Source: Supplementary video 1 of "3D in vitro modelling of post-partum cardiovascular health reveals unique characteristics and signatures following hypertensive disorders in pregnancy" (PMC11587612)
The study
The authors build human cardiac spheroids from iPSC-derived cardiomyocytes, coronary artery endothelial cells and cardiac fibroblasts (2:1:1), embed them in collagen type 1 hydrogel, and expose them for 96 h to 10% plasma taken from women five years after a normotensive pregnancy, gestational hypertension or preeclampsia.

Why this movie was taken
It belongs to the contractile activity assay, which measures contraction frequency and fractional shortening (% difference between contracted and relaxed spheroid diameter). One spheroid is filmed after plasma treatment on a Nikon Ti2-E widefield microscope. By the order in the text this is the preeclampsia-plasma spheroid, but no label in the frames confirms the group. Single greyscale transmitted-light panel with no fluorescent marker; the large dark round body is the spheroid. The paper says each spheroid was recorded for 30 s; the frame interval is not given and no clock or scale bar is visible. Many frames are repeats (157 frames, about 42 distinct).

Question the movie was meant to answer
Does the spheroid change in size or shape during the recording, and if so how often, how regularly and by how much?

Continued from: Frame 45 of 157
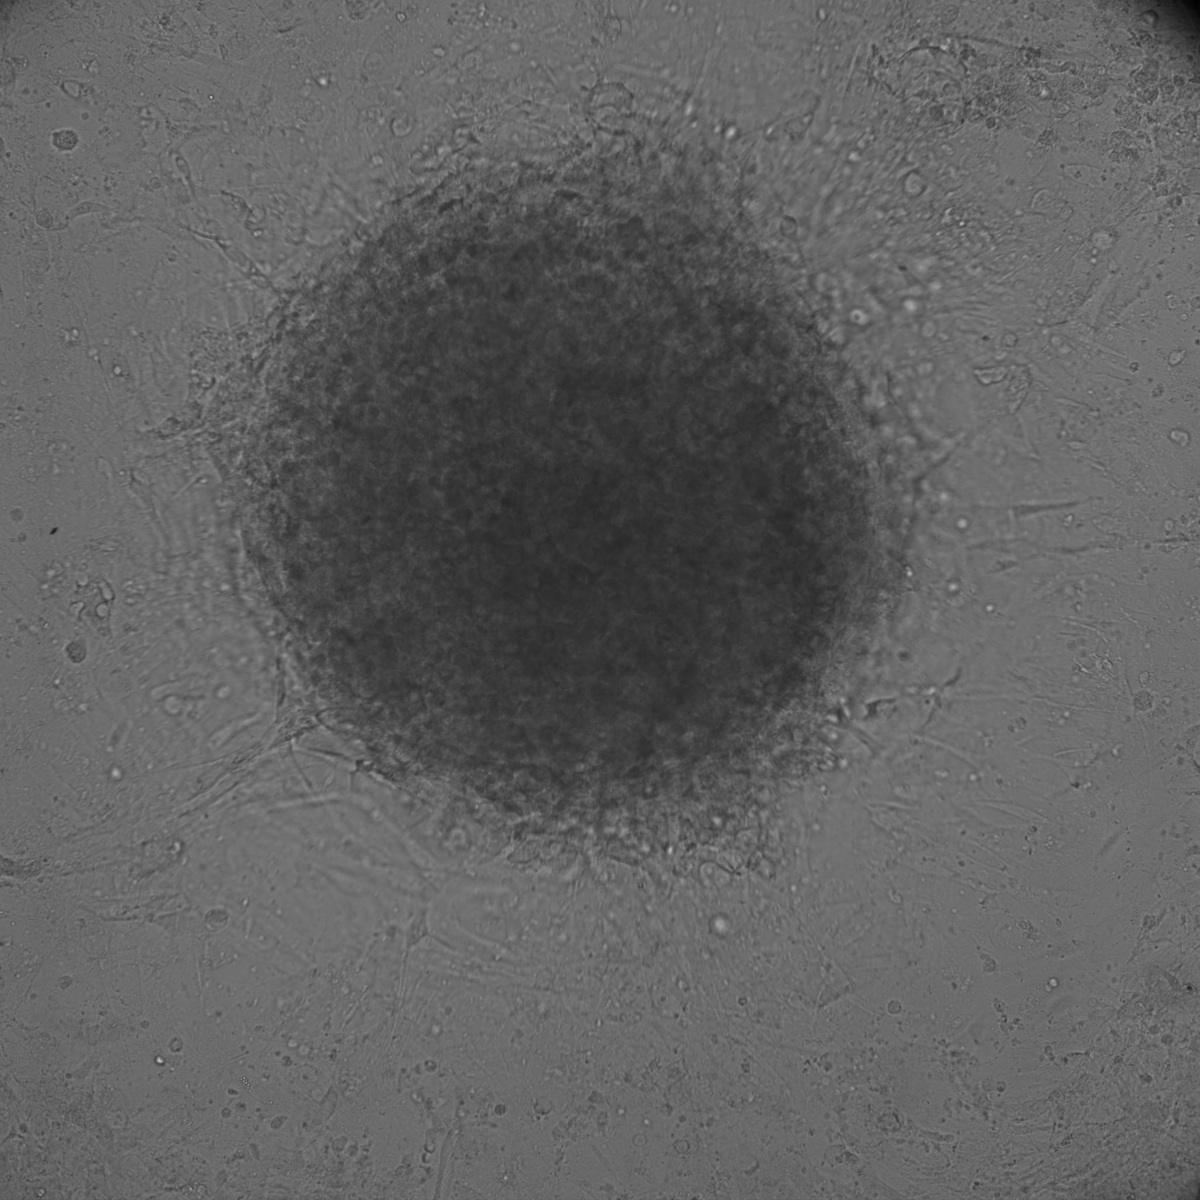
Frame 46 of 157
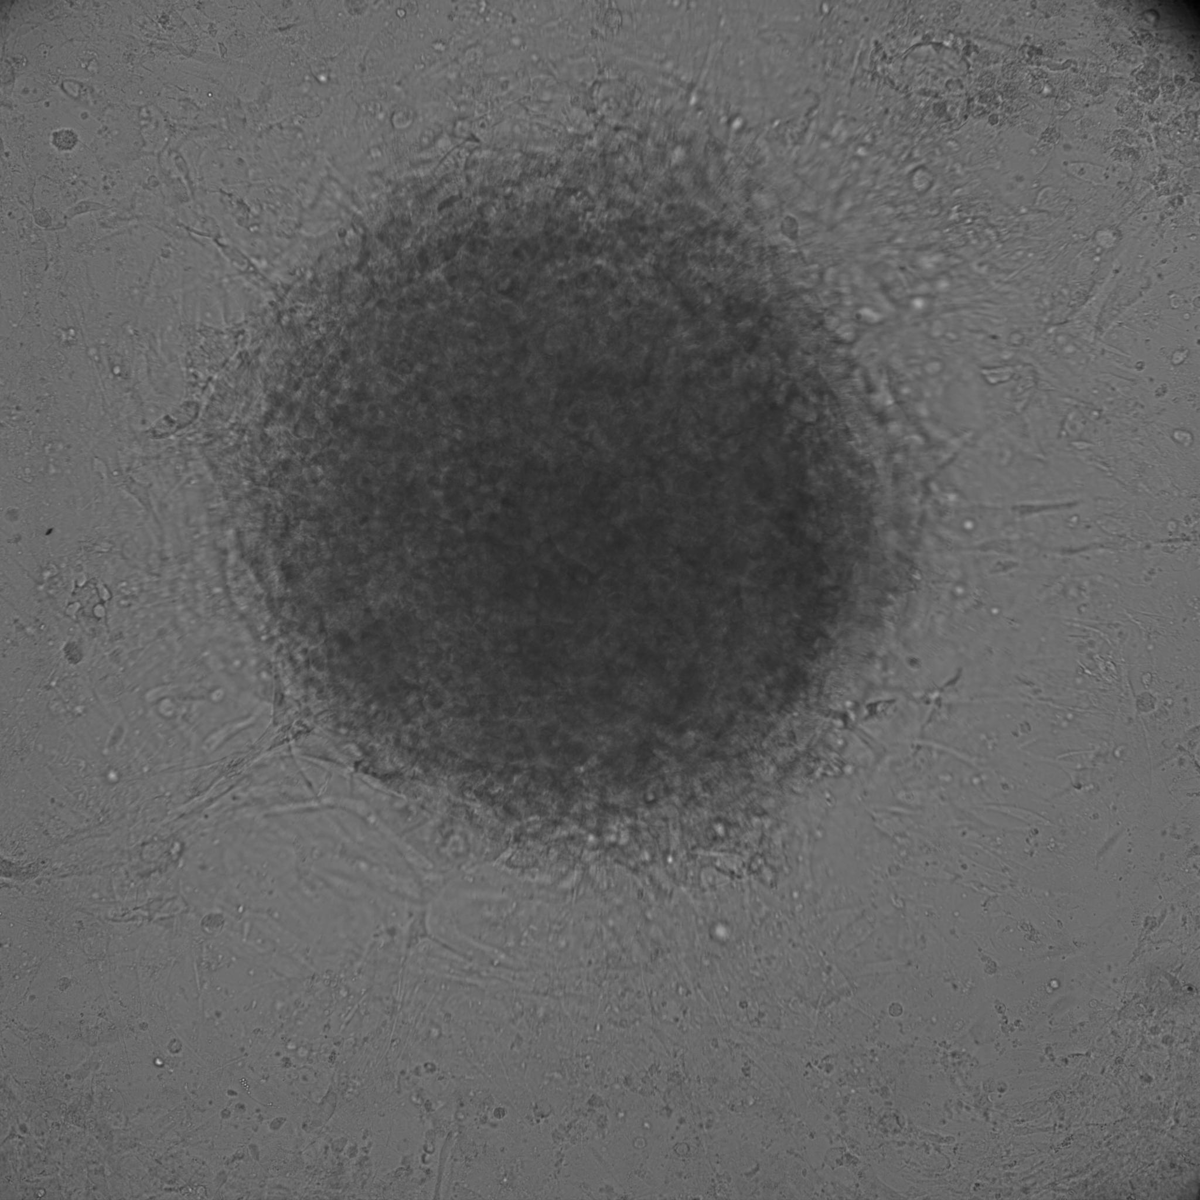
The cardiomyocytes are now relaxing from the sixth beat, and the spheroid is caught partway through re-expansion. Rim cells that were mostly sharp in frame 45 smear radially again around much of the edge, while bodies in the collagen on opposite sides have moved away from the spheroid. That outward direction confirms frame 45 as a near-peak contracted reference. Falling calcium and cross-bridge detachment probably let compressed tissue and stretched matrix recoil.

Most of the inward travel is already undone on every side, including beside the thick bundles of cell processes. The uneven pull in frame 45 is therefore not matched by any side staying contracted; uneven anchorage or tissue activity remains possible.

Smear, near-peak and recoil in frames 44 to 46 repeat the second and third beats, so the twitch course shows no visible slowing within the coarse sampling. The blurred edge makes this frame unsuitable for measuring the relaxed diameter.

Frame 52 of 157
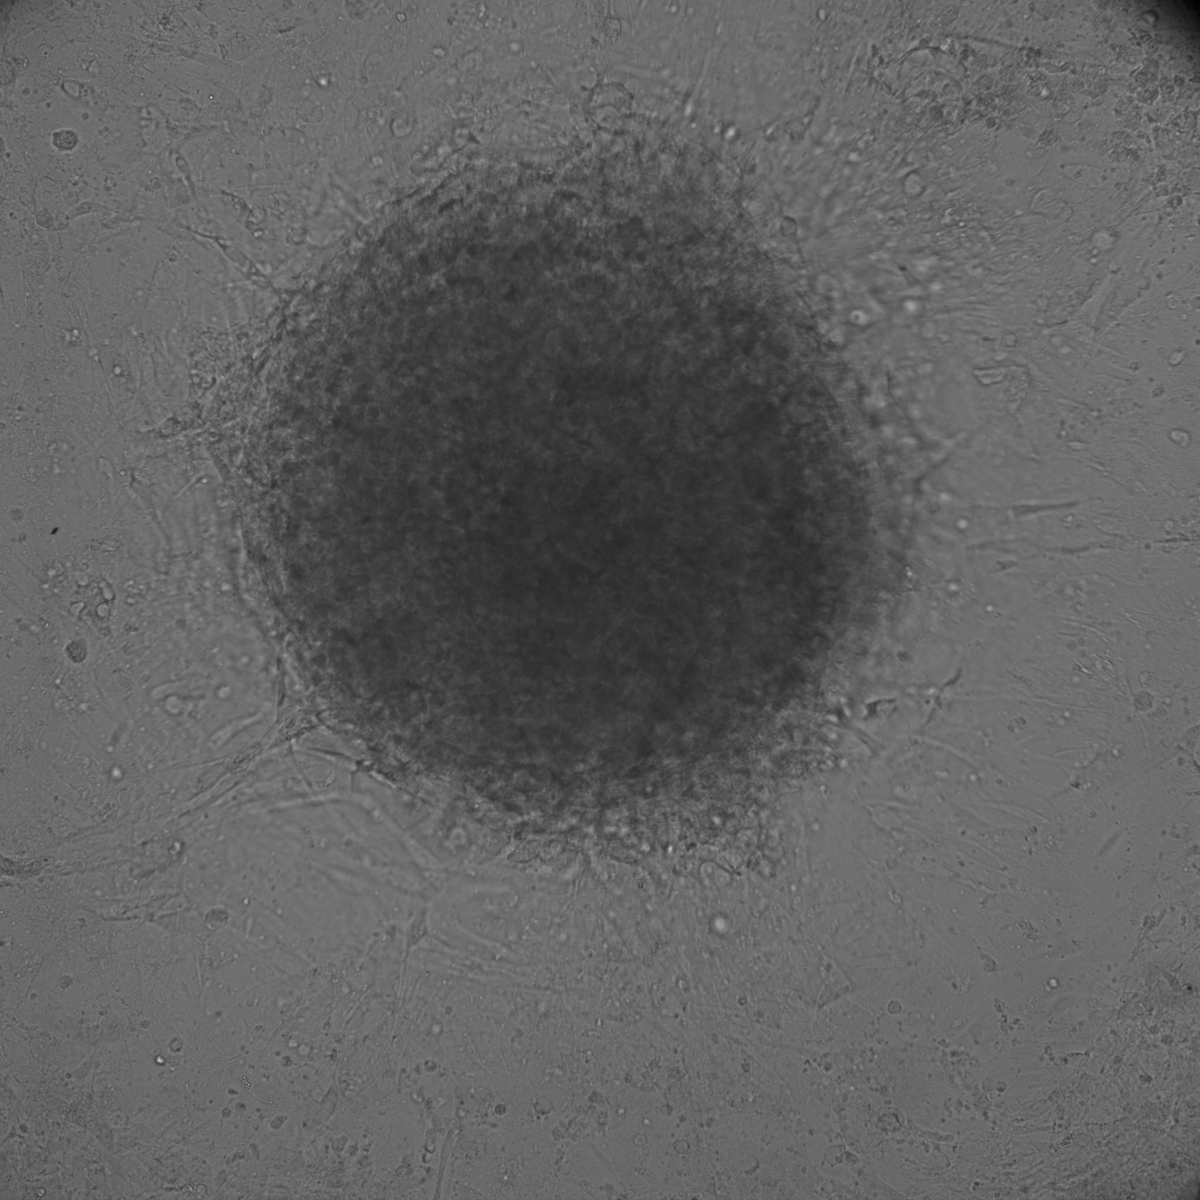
The cardiomyocytes nearly finish relaxing from the sixth beat by frame 47, rest through frame 51, then fire together for a seventh contraction. The rim stays spread during the rest, with only a slight residual recoil and no local twitch, so frame 47 is a usable relaxed reference and frame 51 a slightly better one. By frame 52 the rim is drawn in and its cells are mostly sharp, while bodies in the collagen on opposite sides have moved toward the spheroid. Shortening has therefore probably reached or neared its peak. As in the fifth beat, no heavily smeared frame comes first, and blur along the same side suggests that the end of the inward movement was caught.

Counting first-seen frames mixes beats caught early with beats caught near peak. Allowing for that, the intervals are about 8.4, 8.8, 6.9, 7.7, 7.5 and 7.5 frames. The rhythm remains roughly regular, but the last four intervals average about 14% shorter than the first two. Pacing has quickened since the third beat, perhaps through faster diastolic depolarisation, which this movie cannot show.

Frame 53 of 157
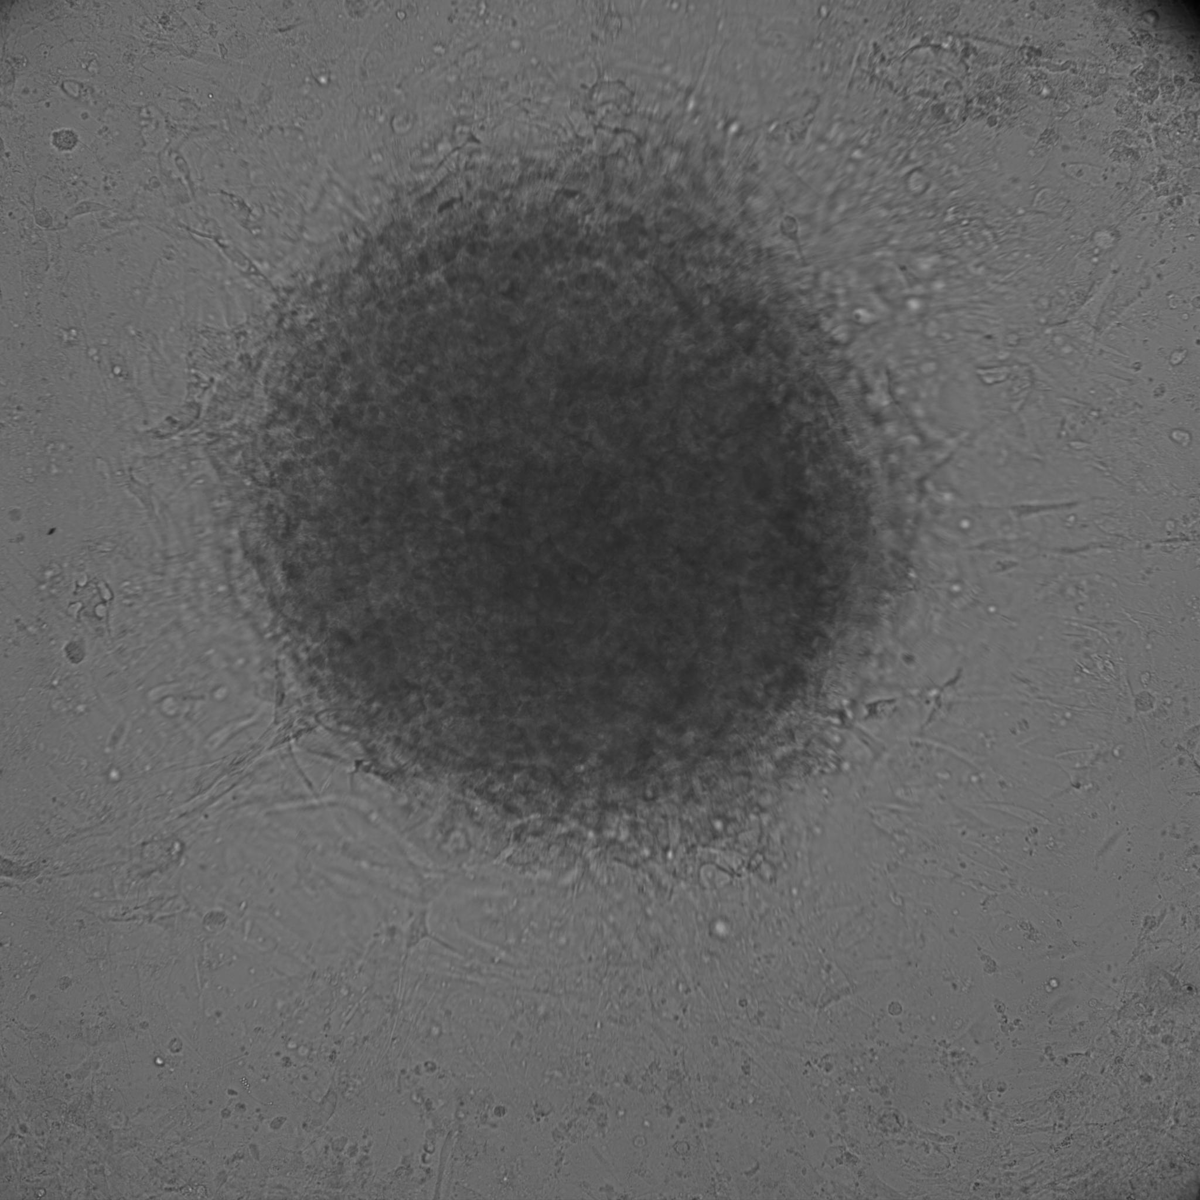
The cardiomyocytes are now relaxing from the seventh beat, and the spheroid is caught partway through re-expansion. Rim cells that were mostly sharp in frame 52 smear radially around the edge. The rim and the bodies in the collagen on opposite sides have recovered nearly half of their inward travel, while the core texture stays nearly in place. The outward direction rules out continued shortening and supports frame 52 as a near-peak contracted reference. Falling calcium and cross-bridge release are probably letting compressed tissue and stretched matrix recoil.

Recoil appears one frame after near-peak shortening, as in the second, third, fifth and sixth beats, and this frame closely repeats the recoil state of frame 38. Although pacing has quickened since the third beat, this step of the twitch has not visibly changed with it. In cardiomyocytes generally, faster beating often comes with faster relaxation, but a change much shorter than one frame could be missed here. The blurred edge makes this frame unsuitable for measuring either diameter.

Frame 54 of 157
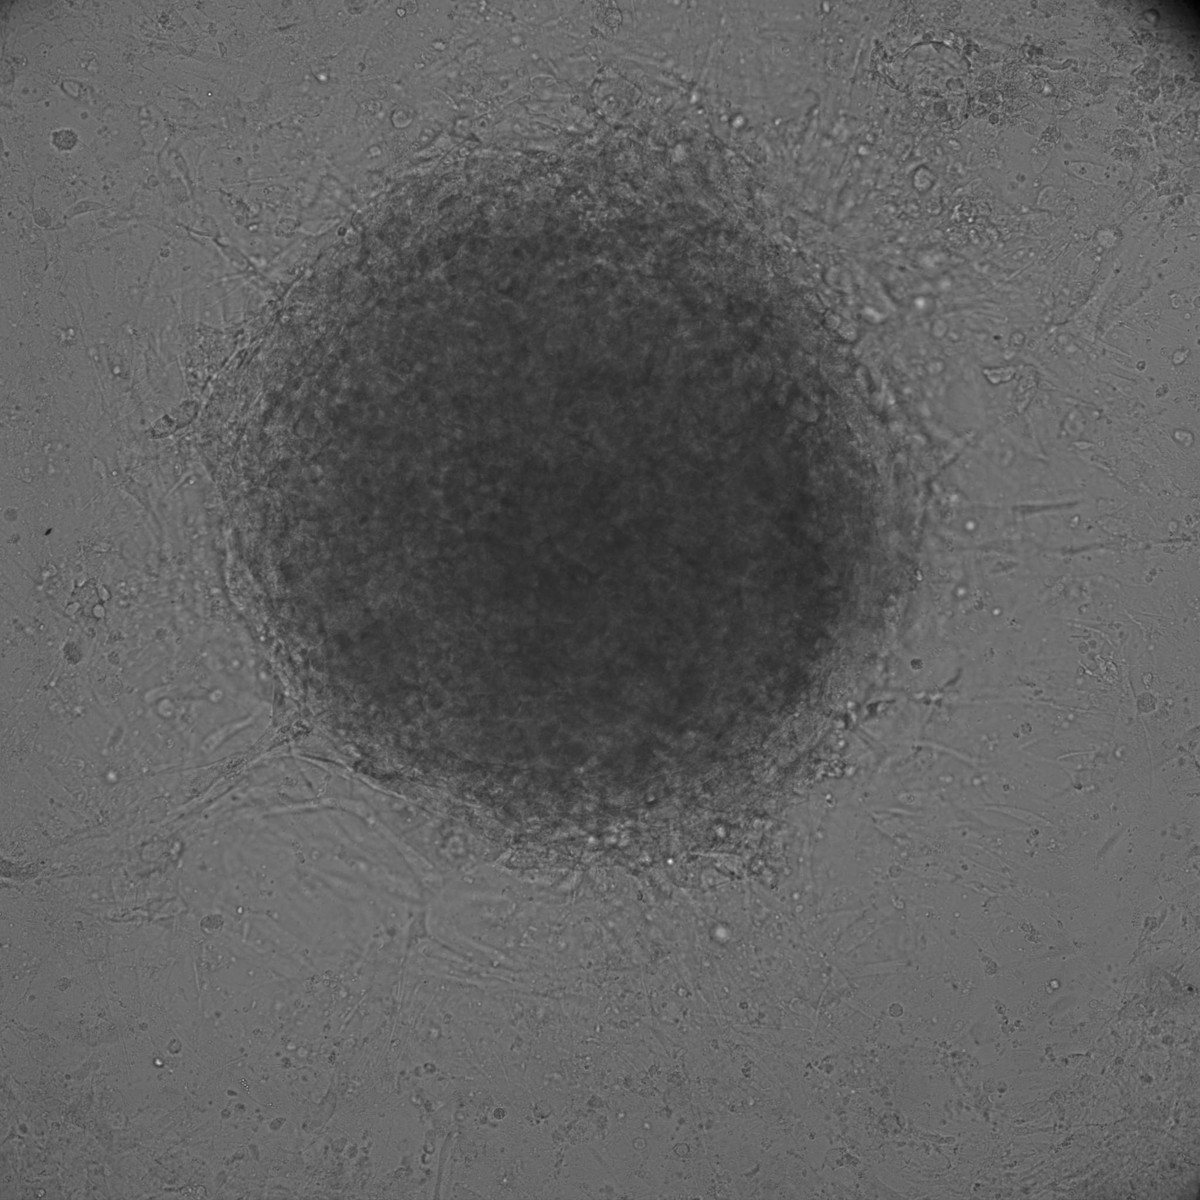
The cardiomyocytes have largely finished relaxing from the seventh beat, and the spheroid is back in its expanded state. Rim cells that were streaked in frame 53 are now individually sharp and lie clearly farther out. Bodies in the collagen have moved outward on opposite sides, most beside the rim and roughly half as far near the edge of the view, so the matrix recoils with the tissue rather than the sample drifting. Most cross-bridges have probably detached as calcium fell.

About half of the outward travel came after frame 53, so that frame caught the middle of the recoil. Bodies near the thick bundles of cell processes also spring back, so any anchoring there restrains the matrix without fixing it.

Near-peak to expanded takes two frames, as in the second, third, fifth and sixth beats, so relaxation remains consistent within the coarse sampling. Frames 52 and 54 form a provisional contracted–relaxed pair, pending the following rest.

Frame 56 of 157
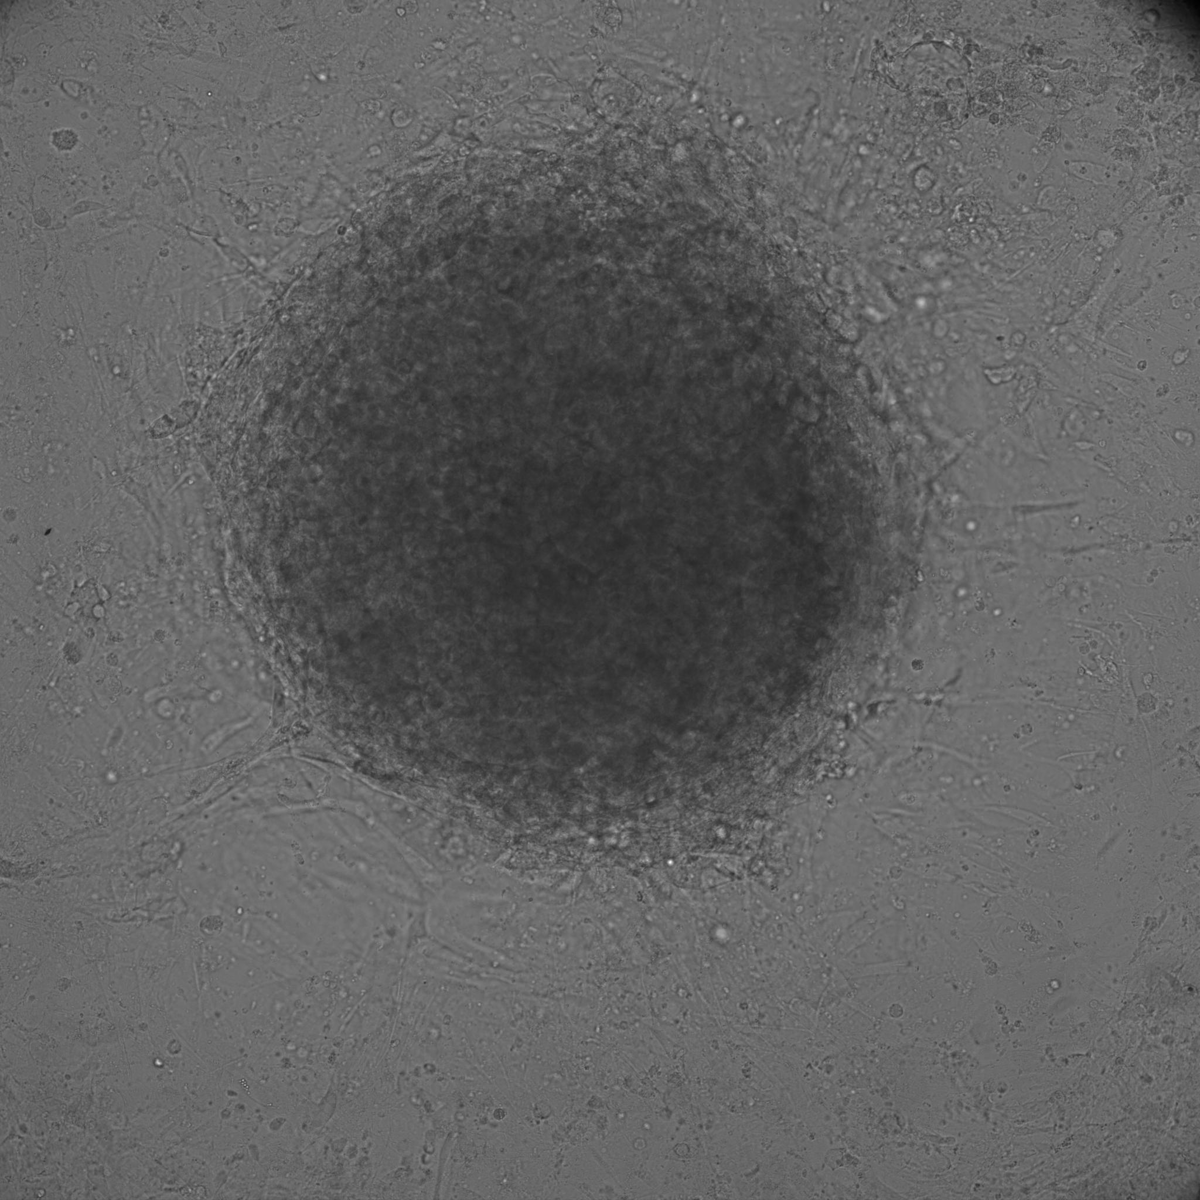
The cardiomyocytes are resting between beats, and the spheroid stays expanded through frames 55 and 56. Rim cells remain individually sharp, but the rim and the bodies in the collagen still creep outward by a small, shrinking amount, a little under a tenth of the twitch's travel. Fast re-expansion was therefore over by frame 54, and a slow tail follows, probably viscous or elastic recoil of tissue and collagen, perhaps with the last fall in calcium. Frame 56 is a slightly better relaxed reference than frame 54 to pair with frame 52.

No part of the rim twitches on its own, so there is no visible sign of a second, independently firing group of cells. Underneath, calcium is probably low, and pacing cells are probably depolarising slowly toward the next threshold, which transmitted light cannot show. The quiet so far fits the earlier rhythm, but it cannot test whether the faster pacing will last; that needs the timing of the eighth beat.

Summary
Cardiomyocytes, with coronary endothelial cells and cardiac fibroblasts, form one dense microtissue anchored in collagen and beat spontaneously. In cardiomyocytes generally, depolarisation triggers calcium release and sarcomere shortening; gap junctions probably spread the impulse here. Seven twitches were followed through frame 56, sharpest in the contracted state around frames 6, 14, 23, 30, 37, 45 and 52, and the whole movie holds twenty. Each time the rim drew inward on all sides within about one frame, then re-expanded mostly within two, probably as calcium fell and compressed tissue and collagen recoiled. The last 5–15% of the recoil trailed through the early rest, so frames 7, 31, 39 and 54 were not fully relaxed. Rests of several frames followed, without local twitching. Surrounding bodies moved in and out with the spheroid, so the matrix carried the load. The relaxed outline returns to the same place throughout, arguing against lasting shrinkage.

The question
Yes, the spheroid changes size repeatedly while staying nearly round. Twenty beats occur in 157 frames, with a mean interval of about 7.9 frames, a range of 6.9 to 8.8, and a beat-to-beat spread near 5%: roughly regular, with modest variation. If 157 frames evenly span 30 s, which is unconfirmed, that is about 40 beats per minute. At peak the rim moves inward by about 3% of the radius, so fractional shortening is near 3%; the diffuse rim and one-frame sampling leave some uncertainty. Beats caught at the same phase reach almost the same depth, so strength is steady. The movie answers most of the question: beating, relative regularity and shortening are clear, and no frames are exact repeats, but rate in real time needs the frame interval. With one spheroid and an unconfirmed group, it says nothing about a plasma effect.

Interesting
1. Contraction pulls on collagen far beyond the rim: bodies near the edge of the view still move about 40% as far as the rim. The matrix may act as a mechanical load and a signal to invading cells. I am sure of the movement. Embedded beads and traction microscopy could measure force, repeated in softer or stiffer gels.

2. The pull is uneven: the rim beside the thick bundles of spindle-shaped cells travels about two thirds as far as the opposite rim. The bundles, perhaps fibroblasts, may anchor that side, but other bundle-free parts move almost as little. Confidence is high in the unevenness, low in the cause. Vimentin and CD31 staining, collagen imaging and laser cutting of bundles would test it.

3. Intervals shorten from about 8.6 frames to about 7.4 after the third beat, then lengthen again to about 8. Pacing therefore wandered rather than steadily quickened, perhaps through changes in diastolic depolarisation; warming by the illumination alone would not predict the return. Moderate confidence, assuming evenly timed frames. Fast, timestamped calcium or voltage imaging would settle it.

4. When a frame catches the very start of a beat (91, 99, 154), one flank of the rim moves first. This could be conduction from a pacing site, but the same flank also leads in the paper's other two recordings, so camera readout is the likelier cause. Filming the same spheroid after rotating it would decide.

